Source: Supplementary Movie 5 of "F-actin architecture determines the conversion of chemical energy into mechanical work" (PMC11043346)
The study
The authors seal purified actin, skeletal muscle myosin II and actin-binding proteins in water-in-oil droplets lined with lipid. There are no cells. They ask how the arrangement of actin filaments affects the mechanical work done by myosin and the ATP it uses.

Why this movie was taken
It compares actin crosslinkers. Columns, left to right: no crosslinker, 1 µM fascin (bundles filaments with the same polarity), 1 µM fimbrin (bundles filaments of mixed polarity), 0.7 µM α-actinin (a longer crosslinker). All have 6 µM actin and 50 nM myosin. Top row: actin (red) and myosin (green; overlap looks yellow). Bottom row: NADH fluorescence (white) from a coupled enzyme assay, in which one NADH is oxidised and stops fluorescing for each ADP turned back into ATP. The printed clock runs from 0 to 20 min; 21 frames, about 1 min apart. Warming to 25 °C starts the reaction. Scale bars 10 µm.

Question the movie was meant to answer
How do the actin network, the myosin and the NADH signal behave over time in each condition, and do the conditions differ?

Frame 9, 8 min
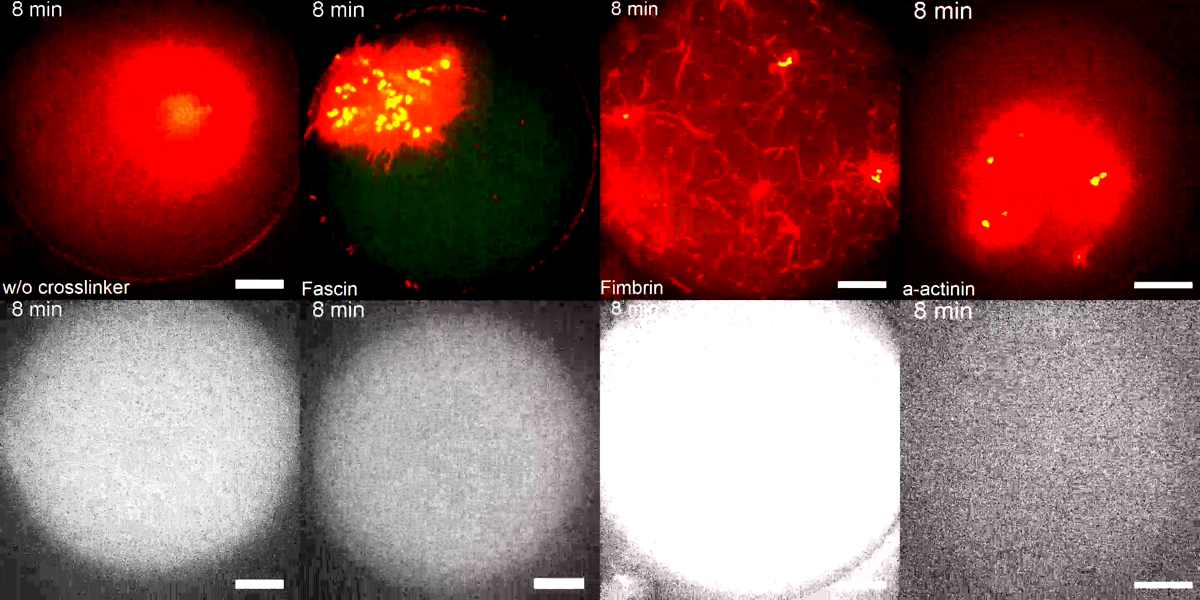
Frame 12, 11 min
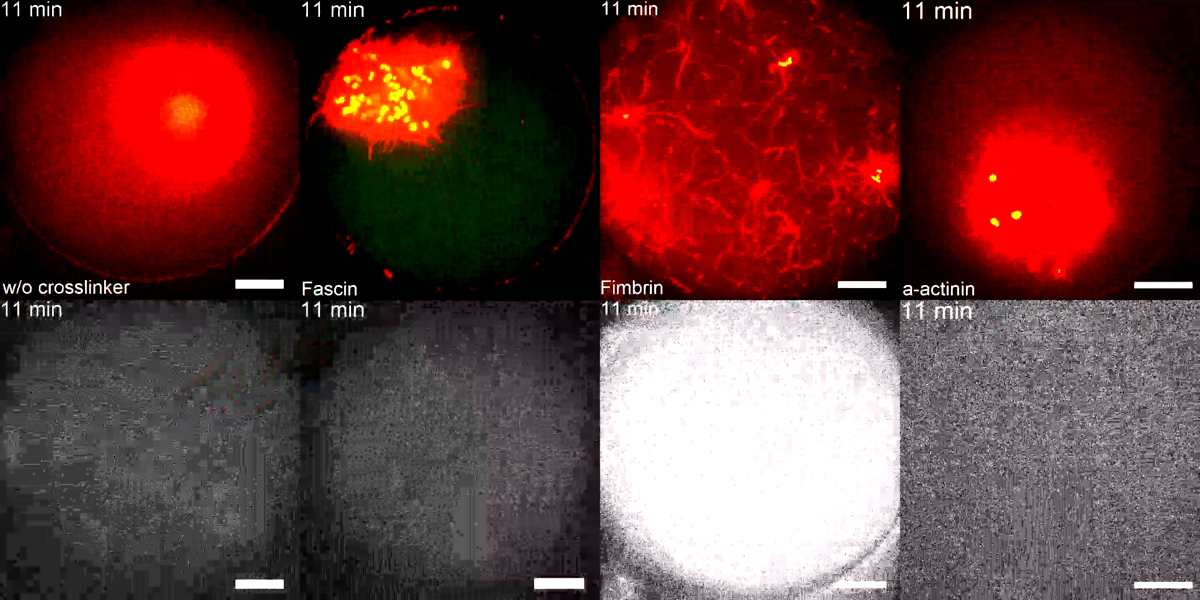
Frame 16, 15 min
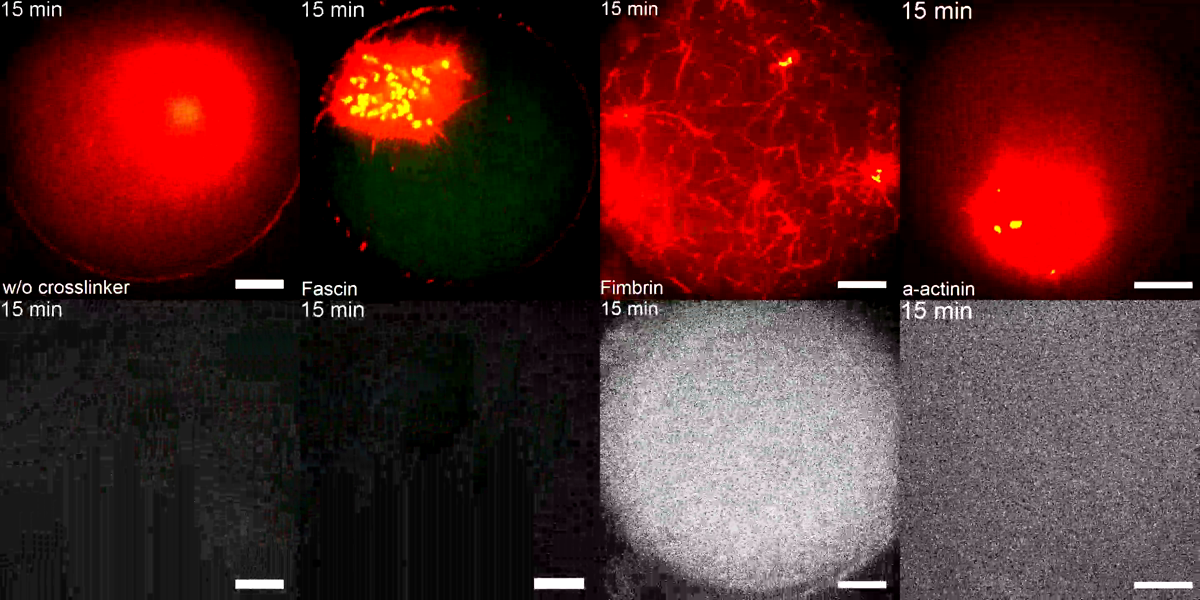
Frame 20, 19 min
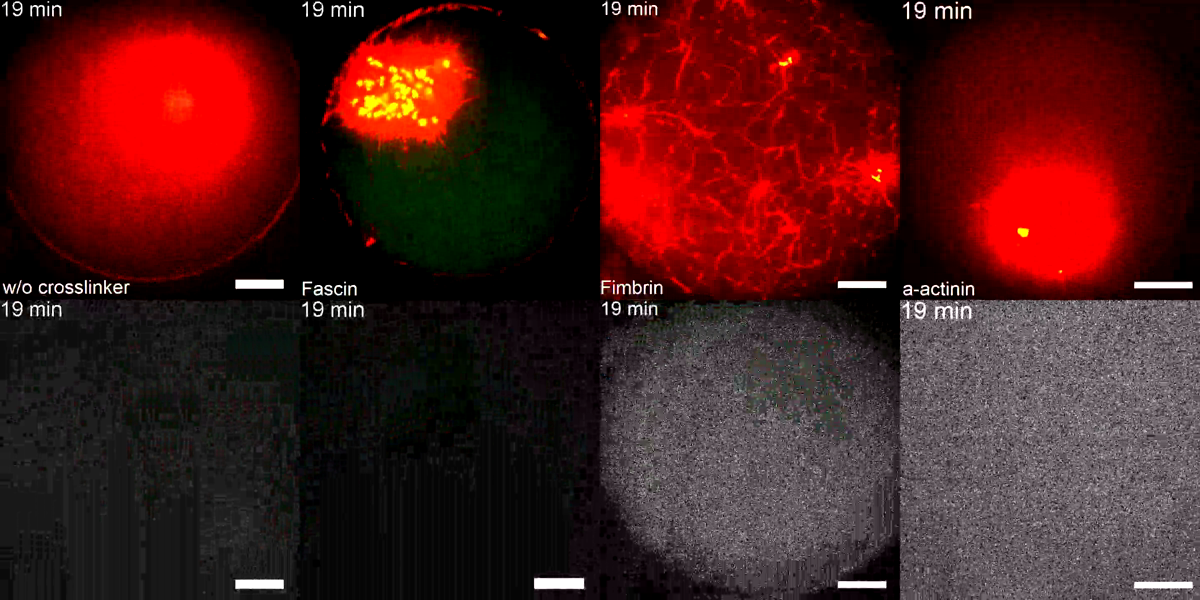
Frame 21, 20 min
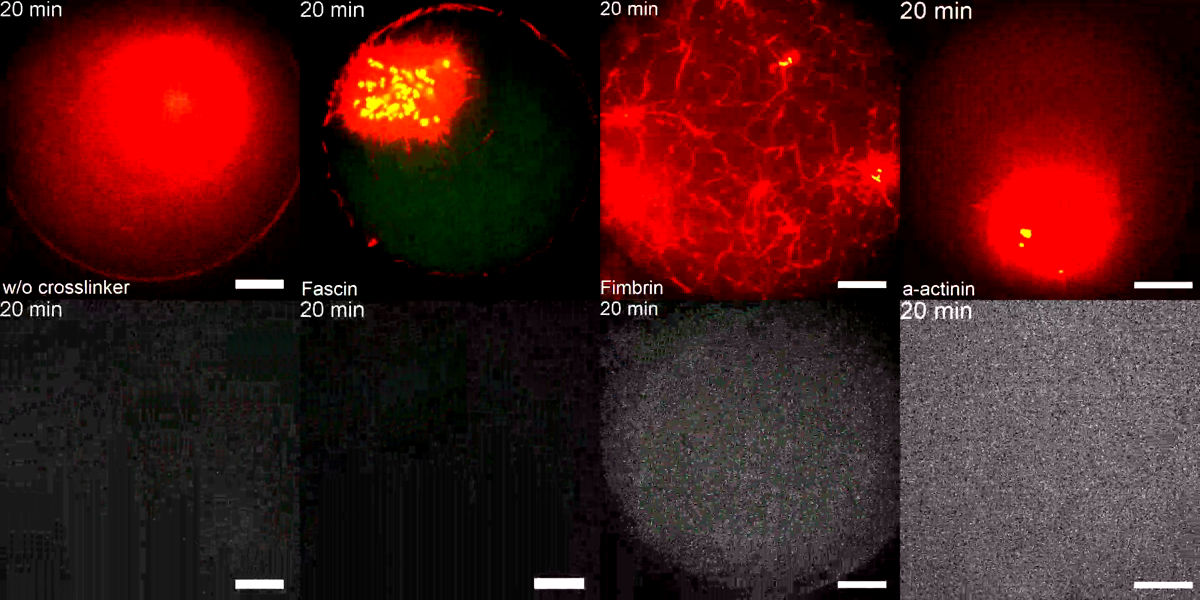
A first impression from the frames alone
Gradual, roughly constant-slope NADH loss in a network that does not contract. Frames: NADH leaves saturation from about 11-13 min and falls gradually through 20 min, while bundles and main myosin foci stay within about 1 µm. Established: a coupled assay reports turnover linearly while NADH is not limiting. Inference: motors cycle slowly under resisted or balanced load in mixed-polarity bundles, so ATP is used without net large-scale work. The slope, not just the delay, argues against a larger starting pool alone. Only one droplet is shown and display scales may differ.

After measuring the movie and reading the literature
Fimbrin network burns ATP slowly without contracting
In two of two droplets where fimbrin bundles the actin, myosin goes on using ATP at a slow, nearly steady rate while the network hardly moves, and this is one of the paper's own main results.

A motor can burn ATP without moving anything. The first reader saw this in the fimbrin droplet: NADH falls steadily while the actin network stands still. The observation holds in two of two droplets with fimbrin and myosin. The cause was not tested in any movie.

In Movie 5, NADH leaves saturation at 11-13 min and then falls by about 25 grey levels a minute (R2 0.9986, 13-19 min). Surviving myosin foci move no more than 0.1 µm and actin features about 0.09 µm, while the same measure finds about 2.6 µm with alpha-actinin. Movie 6 gives the better line: R2 0.9998 over twelve distinct frames.

Several results limit this. The Movie 5 line rests on four times, because frames repeat with frozen clocks. Saturation hides the first 11 minutes. Foci move 0.5-1.6 µm in the first two minutes. Myosin area shrinks in both droplets, and a no-myosin fimbrin droplet shows more apparent flow than either, so stillness alone does not prove stalled motors.

Most of the NADH loss does need myosin. Without it, edge pixels keep 83-85% of their signal at 20 min, against 34-42% in Movie 6, and the paper measures about 2 µM/min. The NADH-only control stays flat, which argues against bleaching.

The reader's supporting argument, that the slope counts against a larger starting pool, does not work from this movie, because each panel has its own gain and floor. The paper's normalised curves and calibrated rates settle that point: 18.5±5.1 µM/min with fimbrin and 50.2±12.0 without crosslinker. Droplet size does not explain it.

Balanced load from opposing filaments is the authors' own proposal. Reduced engagement of motors would look the same: a quarter of the myosin without crosslinker also gives slow ATP use and little power.

None of this is new. The abstract states it; Fig 2 shows the droplet, the near-straight NADH curve and the rates; Fig 4 and Supp Fig 8 place fimbrin low in power and efficiency; Supp Fig 9 supplies the no-myosin control. The missing test would separate load from engagement: count bound motors, or measure turnover after tension is released.

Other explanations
1. Fewer engaged motors: fimbrin or tight bundles limit myosin binding. For: myosin area shrinks in 2 of 2 droplets; the paper invokes competition for cofilin; 12.5 nM myosin without crosslinker also gives a slow rate and little power, near the fimbrin point (a check Fig 1h, m; a check Fig 4b). Against: foci stay on actin for 20 min. Not excluded; about 40%.
2. Larger starting NADH pool or display gain. For: panels are saturated with different floors (about 25, 8 and 104 grey for the exhausted panels), so slopes in grey levels cannot be compared and the first reader's slope argument does not hold. Against as sole cause: normalised curves and calibrated rates differ. About 3%.
3. Background ATP use by actin. About 10% of the rate; as sole cause <2%.
4. Bleaching or focus drift as the cause of NADH loss. Control flat. <2%.
5. Coupling enzymes limiting the rate. Against: other droplets with this assay fall faster. About 2%.
6. Droplet size. Against: diameters do not differ between crosslinkers, and fimbrin rates stay low across about 42-70 µm. <2%.

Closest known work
PMC11043346 (source, opened): nearest; same droplets, same result, same proposed mechanism, with calibrated rates (n=6 fimbrin). Nothing substantive is left as new.
Weirich et al. 2021 Biophys J (not opened, not found in the searches; known only through the source): myosin motion confined in fimbrin bundles; ATP use not described there.
PMC3388086 (passages opened): polar and apolar crosslinked gels contract; cortexillin as apolar crosslinker; no ATP-use passage found.
PMC6615854 (passages opened): simulated unipolar and apolar bundles; no measured ATP use.
PMC6683744 (passages opened): fimbrin and contractility in fly embryos; no energetics passage found.

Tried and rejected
Reconstructing saturated minutes from edge pixels: in Movie 5 bins gave starting values from 301 to 538, rejected; in Movie 6 bins agreed better (325-350). Comparing grey-level slopes across panels: rejected for different gain and floors. Corner glow as a proxy: confounded by neighbouring structure. Scale-bar detection failed for the Movie 5 fascin panel, so its distances are not used. Using the no-myosin fimbrin droplet as a zero-motion baseline failed: its apparent flow was larger, not smaller.

